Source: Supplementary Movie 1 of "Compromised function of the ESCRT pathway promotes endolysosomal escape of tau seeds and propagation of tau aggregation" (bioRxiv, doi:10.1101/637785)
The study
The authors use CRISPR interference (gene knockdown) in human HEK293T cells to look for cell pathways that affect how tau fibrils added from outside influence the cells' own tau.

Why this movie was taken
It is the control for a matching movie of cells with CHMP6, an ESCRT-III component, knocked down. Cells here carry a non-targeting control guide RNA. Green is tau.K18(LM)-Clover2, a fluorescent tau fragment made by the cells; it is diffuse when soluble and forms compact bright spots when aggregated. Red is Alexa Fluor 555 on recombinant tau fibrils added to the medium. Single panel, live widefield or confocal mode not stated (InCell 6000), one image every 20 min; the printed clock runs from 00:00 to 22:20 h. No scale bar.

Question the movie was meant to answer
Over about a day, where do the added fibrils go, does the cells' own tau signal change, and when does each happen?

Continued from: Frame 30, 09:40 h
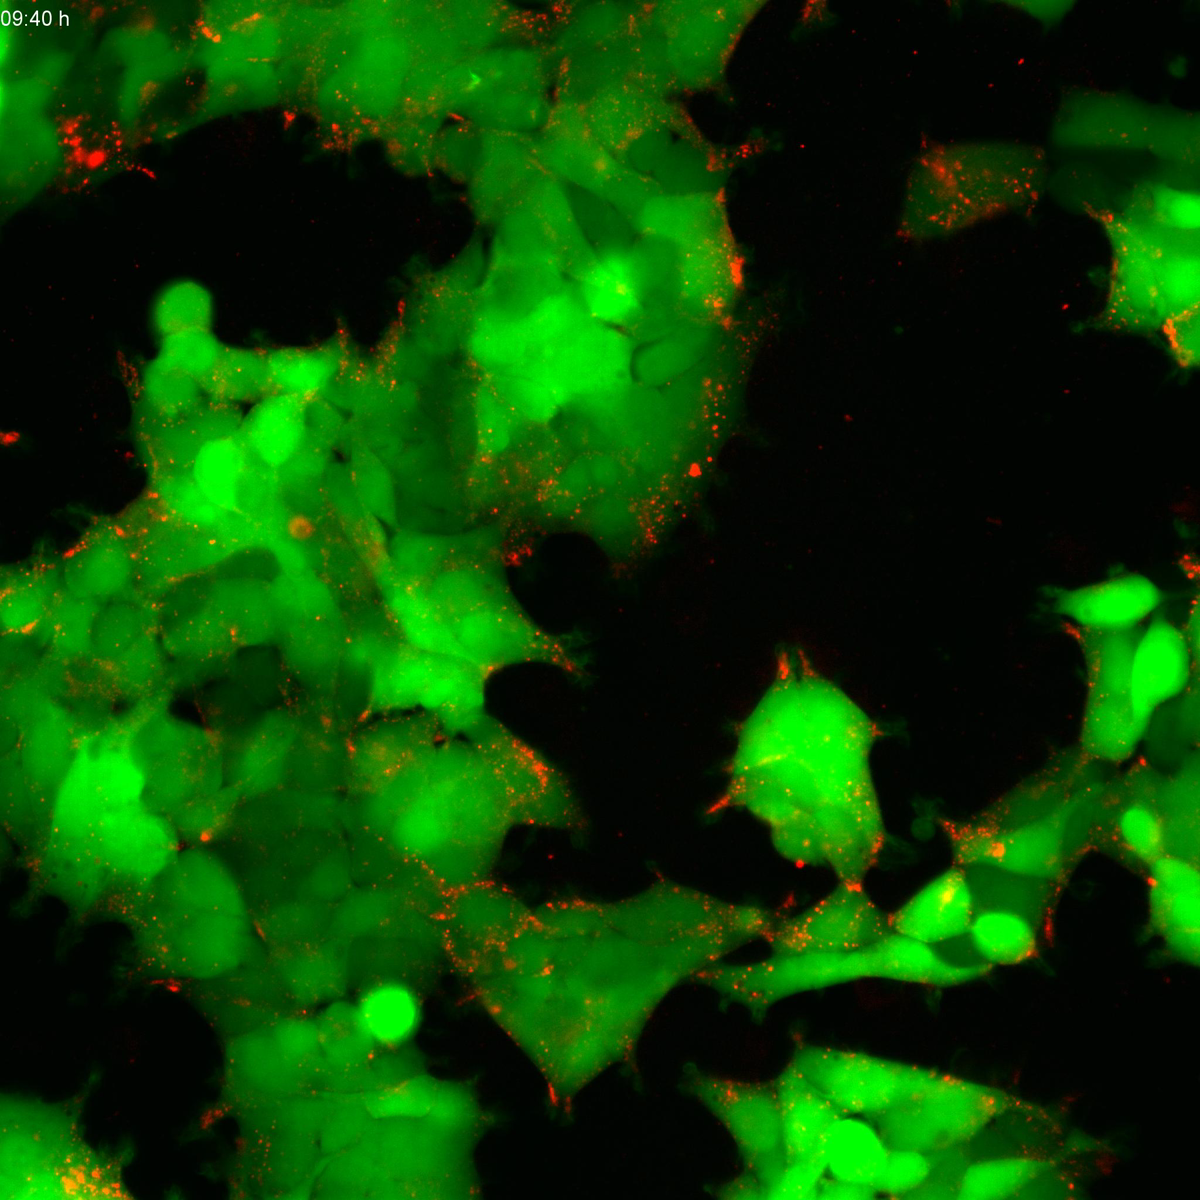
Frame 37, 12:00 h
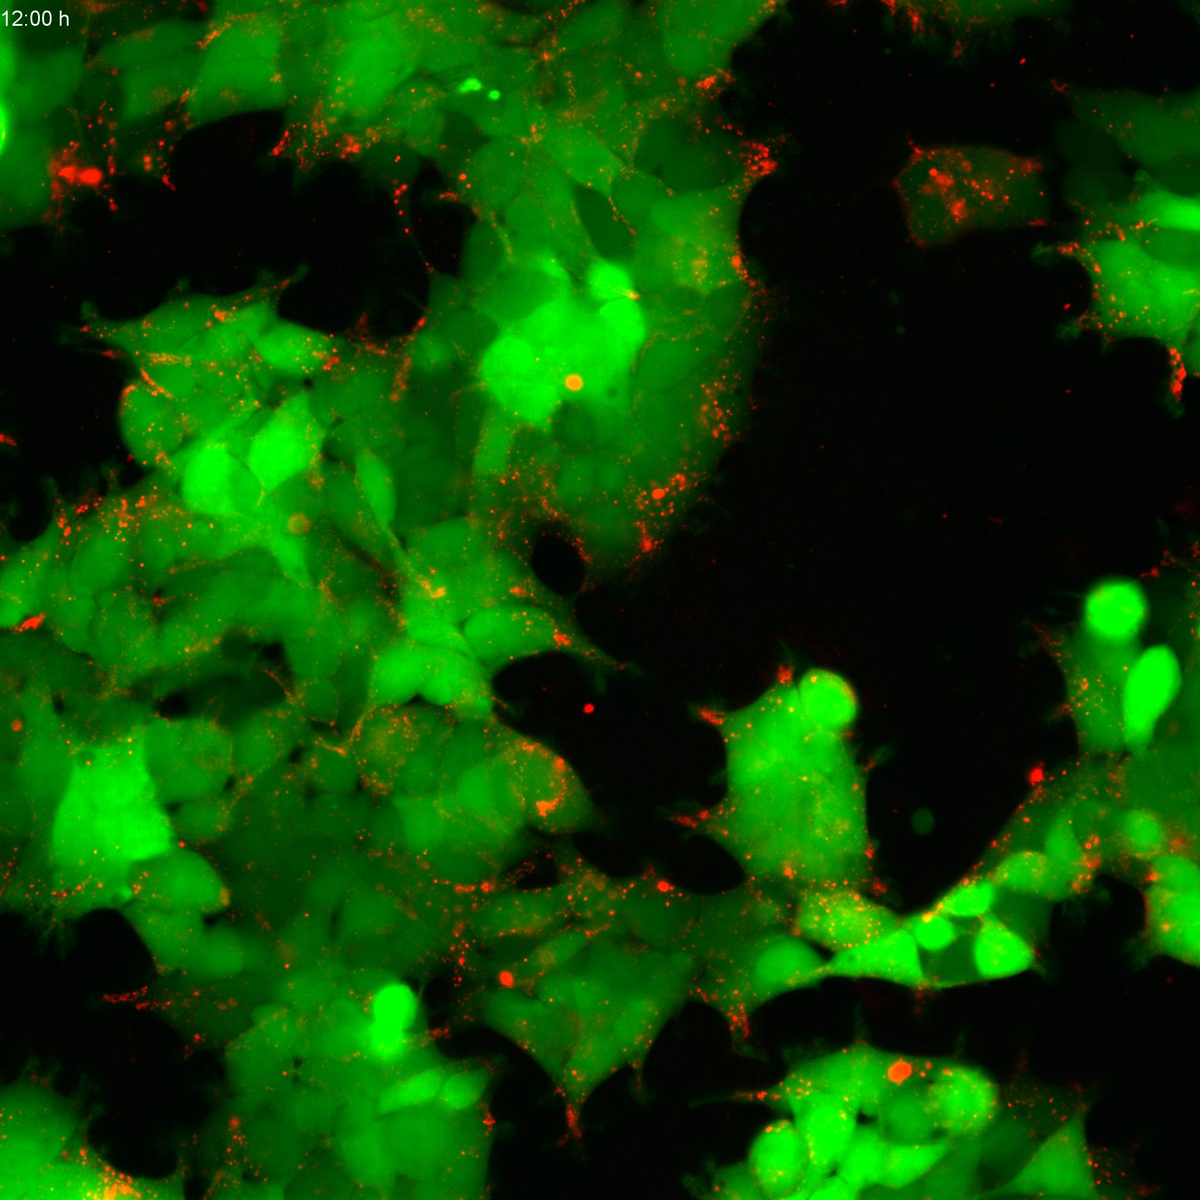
One cell in the upper sheet now probably contains aggregated tau. The Clover2 streak keeps brightening and becomes two compact spots by about 11:00 h, which by 12:00 h are far brighter than the surrounding cytoplasm and carry little Alexa 555. This fits soluble reporter being recruited onto a growing aggregate. A tiny escaped seed could be too dim to see, but spontaneous aggregation remains possible. The structure was first visible a little over two hours after widespread fibril capture and remains a rare exception. The chain's bright patch still overlaps fibrils and remains ambiguous.

Uptake probably continues: in the dim solitary cell at upper right, scattered puncta gather into fewer, larger central patches, consistent with endosomes clustering or fusing. The speck held by the isolated cluster lies within its outline from about 11:20 h as the cells spread past it. By contrast, a large clump lands abruptly on the lower cluster at 10:20 h and stays, suggesting surface attachment of a preformed fibril mass.

The isolated cluster broadens its junction with the chain. A bright cell near the bottom becomes two-lobed by 11:20 h, probably dividing, and another rounds at right, all with smooth Clover2.

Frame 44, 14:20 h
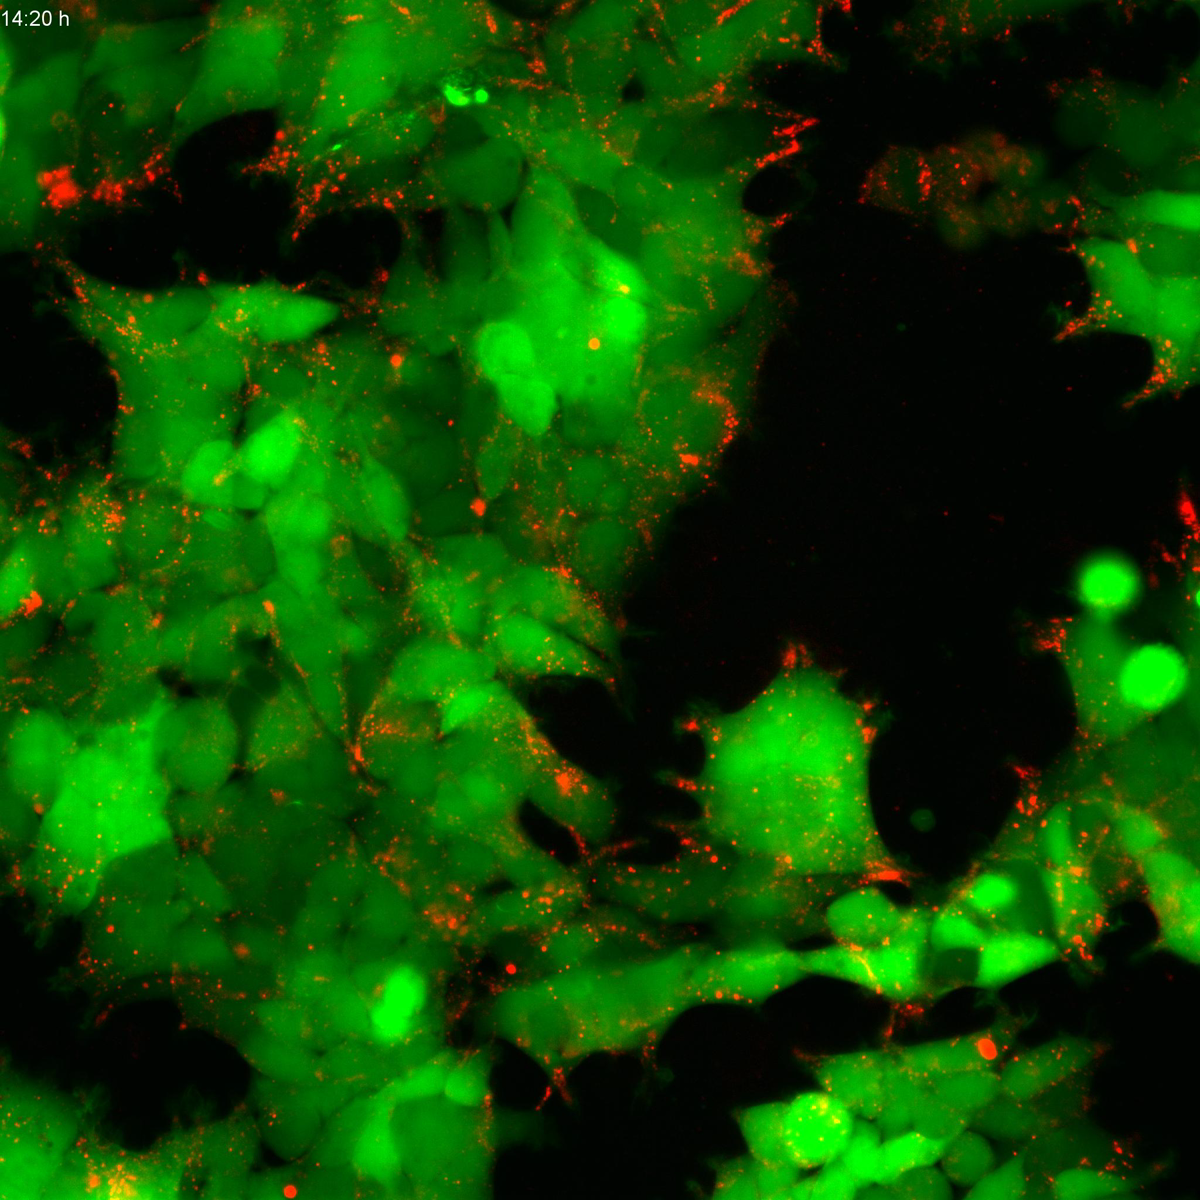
The probable aggregate in the upper sheet has now lasted about eight hours since it was first a streak. It stays compact and far brighter than its cytoplasm, and by 14:20 h it is a lumpy mass beside a smaller spot. A stable inclusion fits better than a passing fold.

Other cells may be starting. A faint Clover2 streak near the upper-left gap at 13:20 h sharpens into a spot by 13:40 to 14:00 h. In the left sheet, a lens-shaped body with fine internal lines appears around 13:40 h, and a tiny streak in another cell below it sharpens by then. All carry little Alexa 555, and each must persist to count. Most cells remain smooth for Clover2. The chain's bright patch no longer stands out, which weakens that candidate.

Fibril-loaded cells keep dividing. At the right margin of the central-left sheet, the cell with the compact patch gives way to two rounded bodies around 13:20 h, both bearing fibrils, which then re-spread. The cell between the isolated cluster and chain also rounds with puncta over its interior, then flattens. Division probably shares out endosomal cargo, diluting each cell's load. On the lower cluster, the large clump stays attached as its host rounds and divides, and goes with one daughter.

The dim solitary cell rounds, then becomes lobed and granular by 14:20 h; division or blebbing death are both possible. Two bright cells at right stay round for over 90 minutes, perhaps delayed in mitosis or detaching.

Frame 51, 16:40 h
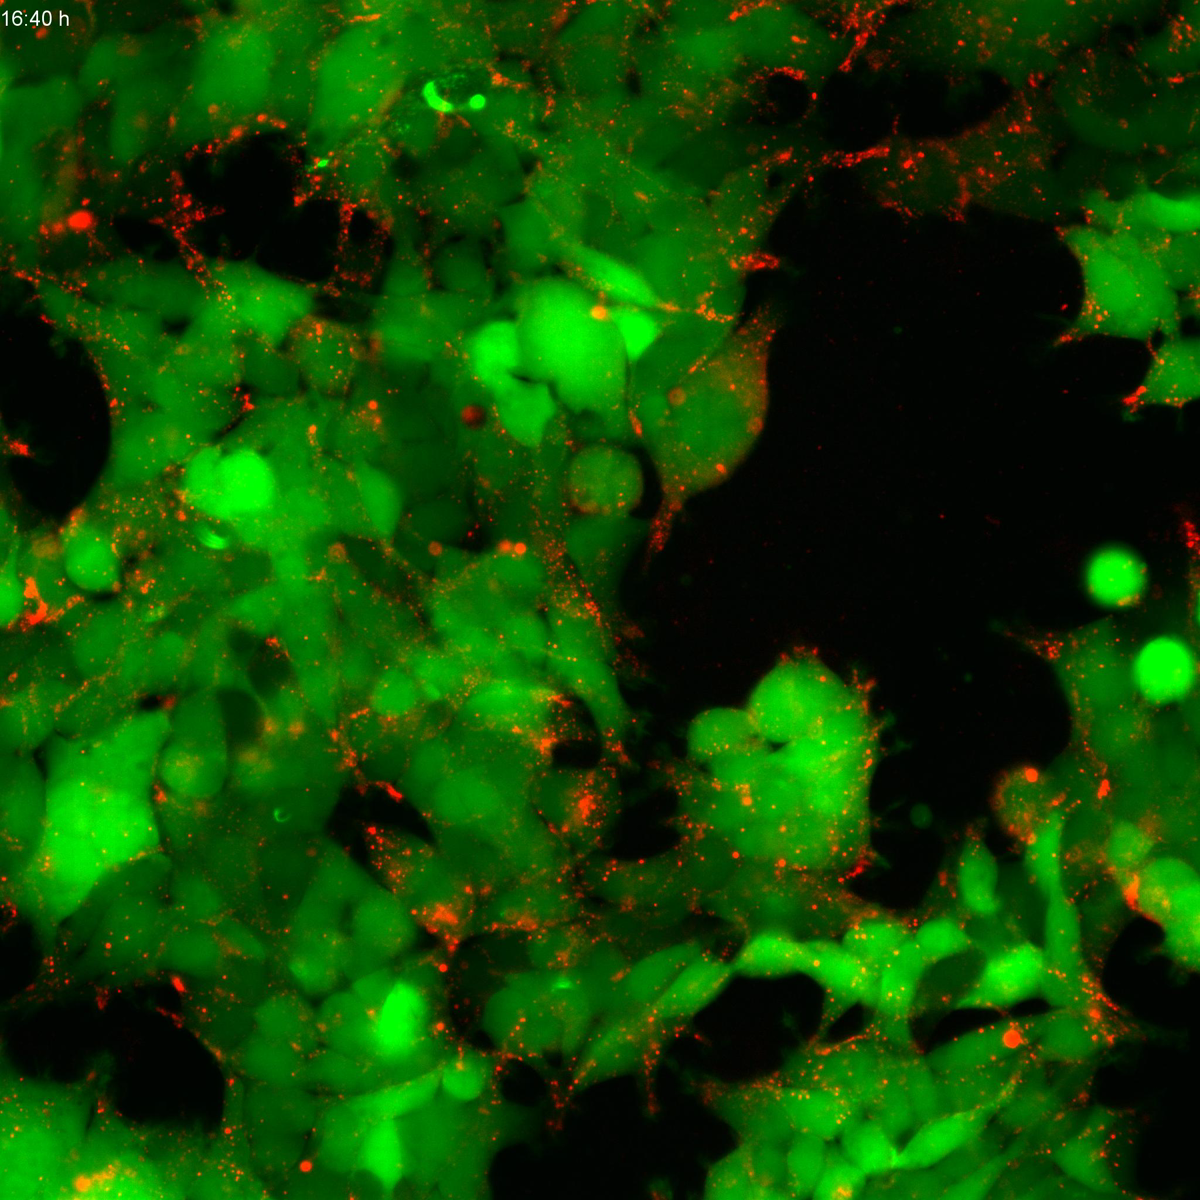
Tau aggregation now looks established in the upper-sheet cell and is probably starting in a few others. Its compact Clover2 mass lengthens into a crescent beside a separate spot, curving around a dimmer round region crossed by fine Clover2 strands. This fits an inclusion growing as it recruits soluble tau, perhaps moulded around the nucleus or a vacuole. The spot near the upper-left gap, the lined body in the left sheet and the tiny streak below it have all lasted about three hours, which favours aggregates over folds. The lined body narrows to a bright crescent by 16:40 h, and the streak curls into an arc. A bright patch in a cell left of the chain sharpens from 16:00 h and is a newer candidate. All have little Alexa 555, but most cells stay diffuse despite heavy fibril loads, so seeding remains rare relative to capture.

The dim solitary cell re-spreads, keeps its puncta and meets its neighbours, which favours division over death. A chain cell rounds with fibrils on or inside it by 15:00 h, then appears as two flattening cells by 16:00 h. In the isolated cluster, a fibril-bearing cell rounds and becomes two-lobed by 16:40 h. The two bright cells at right have stayed round for about four hours, making mitotic arrest or dying more likely than ordinary division.

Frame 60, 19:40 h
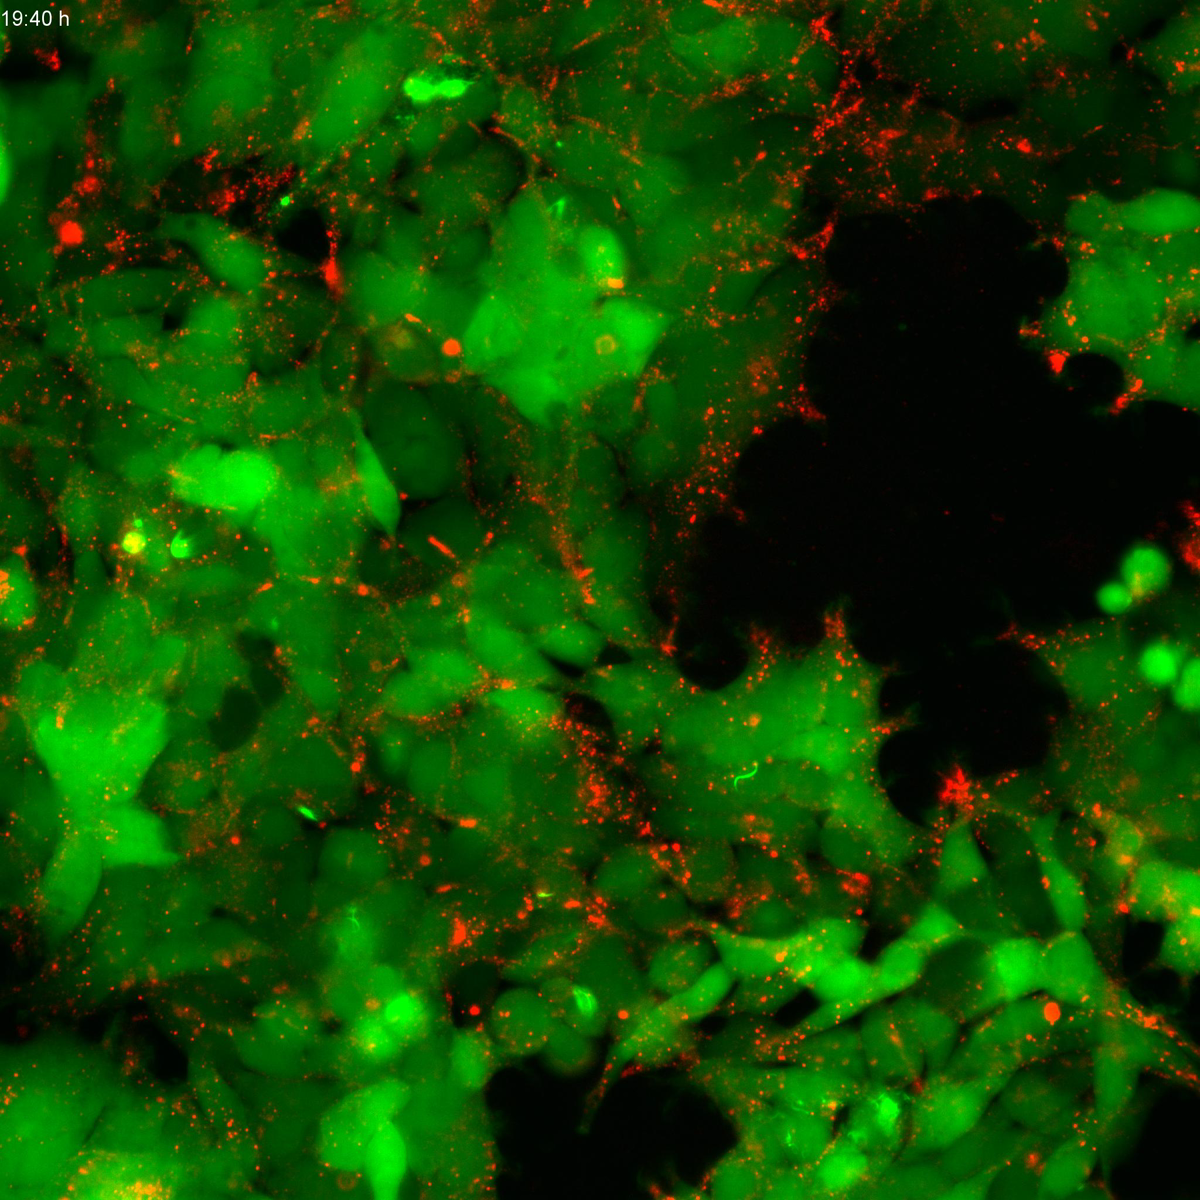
More cells now probably carry aggregated tau, so aggregation is appearing across the culture well after fibril capture. In the formerly isolated cluster, a sharp curved Clover2 thread is absent at 18:00 h, visible at 18:20 h, and lengthens while bending and turning through 19:40 h. It carries about as much Alexa 555 as its surroundings and fits a fibril bundle that recruited soluble reporter within tens of minutes, although it could have come into focus as its host flattened.

The upper-sheet inclusion persists as an elongated mass, the upper-left spot remains, and the left-sheet crescent condenses into a compact body. The patch left of the chain opens into a branched, star-like bundle at 17:20 h and then a fan of strands by 19:40 h. In the bottom cluster, a compact mass grows from about 17:20 h, and neighbouring cells hold several fine threads by 19:40 h. Such fibrous forms look like tau bundles rather than folds. One left-sheet spot overlaps fibrils and is ambiguous. Most fibril-loaded cells still stay diffuse.

Cells also spread over the left gap and into the central gap, bearing fibrils. The two long-rounded cells at right become two-lobed by 19:20 to 19:40 h, with unequal lobes in one: delayed division or fragmenting death.

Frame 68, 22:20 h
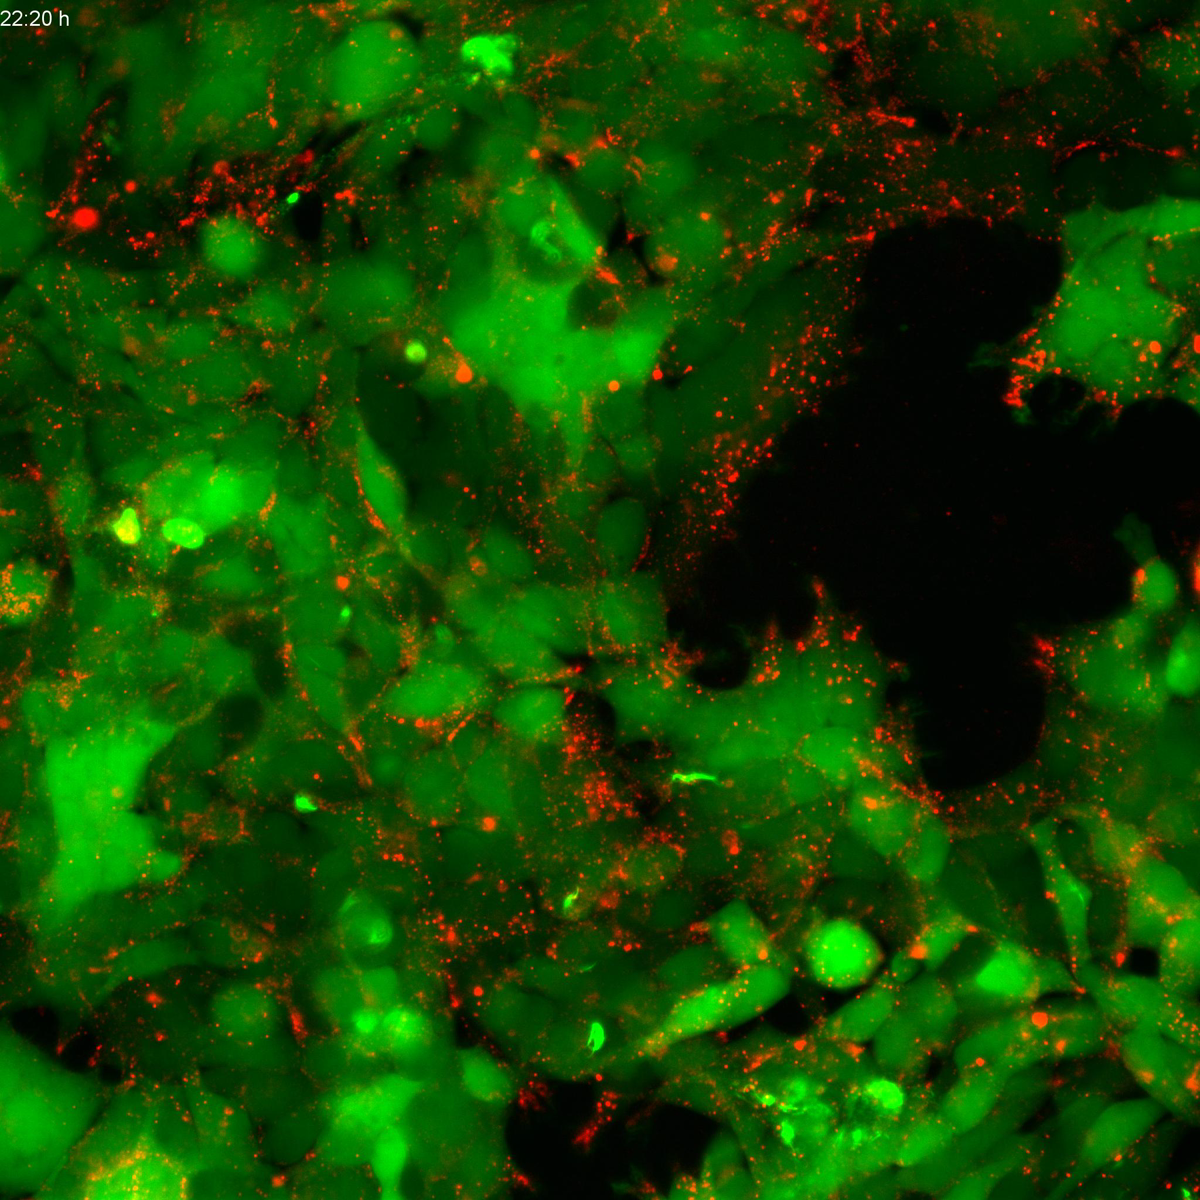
Seeded-looking aggregation is now stable in a minority of cells. In the formerly isolated cluster, the curved Clover2 thread straightens by about 20:40 h and becomes a thicker bar with forked ends, roughly twice its first visible length. From about 20:40 h Alexa 555 puncta lie along it, covering three to five times as much of the bar as of the surroundings in most images. They could be added fibrils joining the bundle, or vesicles crowded against it. Its persistence for four hours fits a fibril bundle adding soluble tau rather than a focus artefact. The upper-sheet mass and upper-left spot persist, and sharp threads and foci multiply in the bottom cluster. The left-sheet crescent swells into a smooth-rimmed oval, so a shrunken cell is possible. A curled structure in the bright upper-central cell is a new, unproven candidate.

Cells bridge the lower bay of the gap by about 21:00 h, bringing fibrils along the joined edge. A chain cell rounds by 22:00 h, probably for mitosis. The long-rounded cells at right elongate and partly re-spread, so my arrest-or-death reading now looks less likely.

Widespread fibril capture thus preceded the first probable aggregate by a little over two hours, and most of the others by nine hours or more. Most fibril-loaded cells remain diffuse, probably because escape or templating is limiting.

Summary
HEK293T cells making a soluble tau reporter, tau.K18(LM)-Clover2, captured added fibrils for hours before a few showed probable aggregation. From other work, fibrils bind surface heparan sulfate and enter endosomes; only material reaching the cytosol can template cellular tau. At 00:00 h Clover2 was almost wholly diffuse and fibrils scarce. Alexa 555 puncta gathered at cell margins from about 02:00 h, marked most clusters by 04:00 h, and formed tight groups in some cells from about 05:20 h, probably endosomes and lysosomes. In one cell a faint Clover2 streak appeared at 06:20 h, brightened steadily, became two compact spots by about 11:00 h and persisted as an inclusion. Three more candidates appeared around 13:20 to 13:40 h and lasted to the end. A thread in another cell appeared at 18:20 h and thickened into a bar by 22:20 h, when threads and foci were also present in several other cells, including a group near the bottom. Meanwhile cells divided and spread towards confluence, carrying fibrils. Most stayed diffuse, so a step after capture, probably escape or templating, seems limiting.

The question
The movie answers partly. Capture is clear: fibrils are sparse at 00:00 h, decorate edges at 04:20 h, and cover bodies and contacts by 09:40 h, increasing to the end. Uptake is only probable, because surface and internal puncta cannot be separated. Cellular tau does change, in a minority of cells: one streak from 06:20 h that becomes an inclusion, a few candidates from about 13:20 h, and several more between 16:00 and 22:20 h. The first aggregate therefore follows widespread capture by a little over two hours, but most follow by nine hours or more. Seeding as the cause is not proven, because there is no fibril-free control here, and shrunken or overlapping cells can mimic foci. In the matching Movie S2, described as the CHMP6 knockdown, compact Clover2 bodies fill most clusters by about 12:00 h, far more than here, but one field of each cannot establish what CHMP6 does.

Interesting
Fibrils favour free edges and protrusion bases early: at 04:20 h puncta cover about three times as much of the cell rim as of the interior. Exposed membrane may capture more, perhaps through accessible heparan sulfate. The pattern is clear; the cause is a guess, since thick, bright interiors could hide puncta. Heparinase treatment and surface-signal quenching, compared between sparse and confluent cells, would test it.

Cells divide while carrying fibrils, as around 13:20 h and 15:00–16:00 h. Division may dilute endosomal cargo and shape which daughters seed. I am fairly confident of the divisions, but not of how cargo is shared. Tracking lineages with nuclear and lysosomal markers, with and without cell-cycle arrest, would test this.

Probable aggregates differ in form: a lumpy mass, a crescent, a branched bundle, and a thread that became a fork-ended bar. Most carry little Alexa 555, but the bar gained a line of fibril puncta from about 20:40 h. Different seeds, cytosolic geometry or tau levels could explain the forms. The shapes are clear, but their nature is uncertain. FRAP, correlative electron microscopy and clonal passaging could separate fibril bundles, distinct strains and membrane folds.

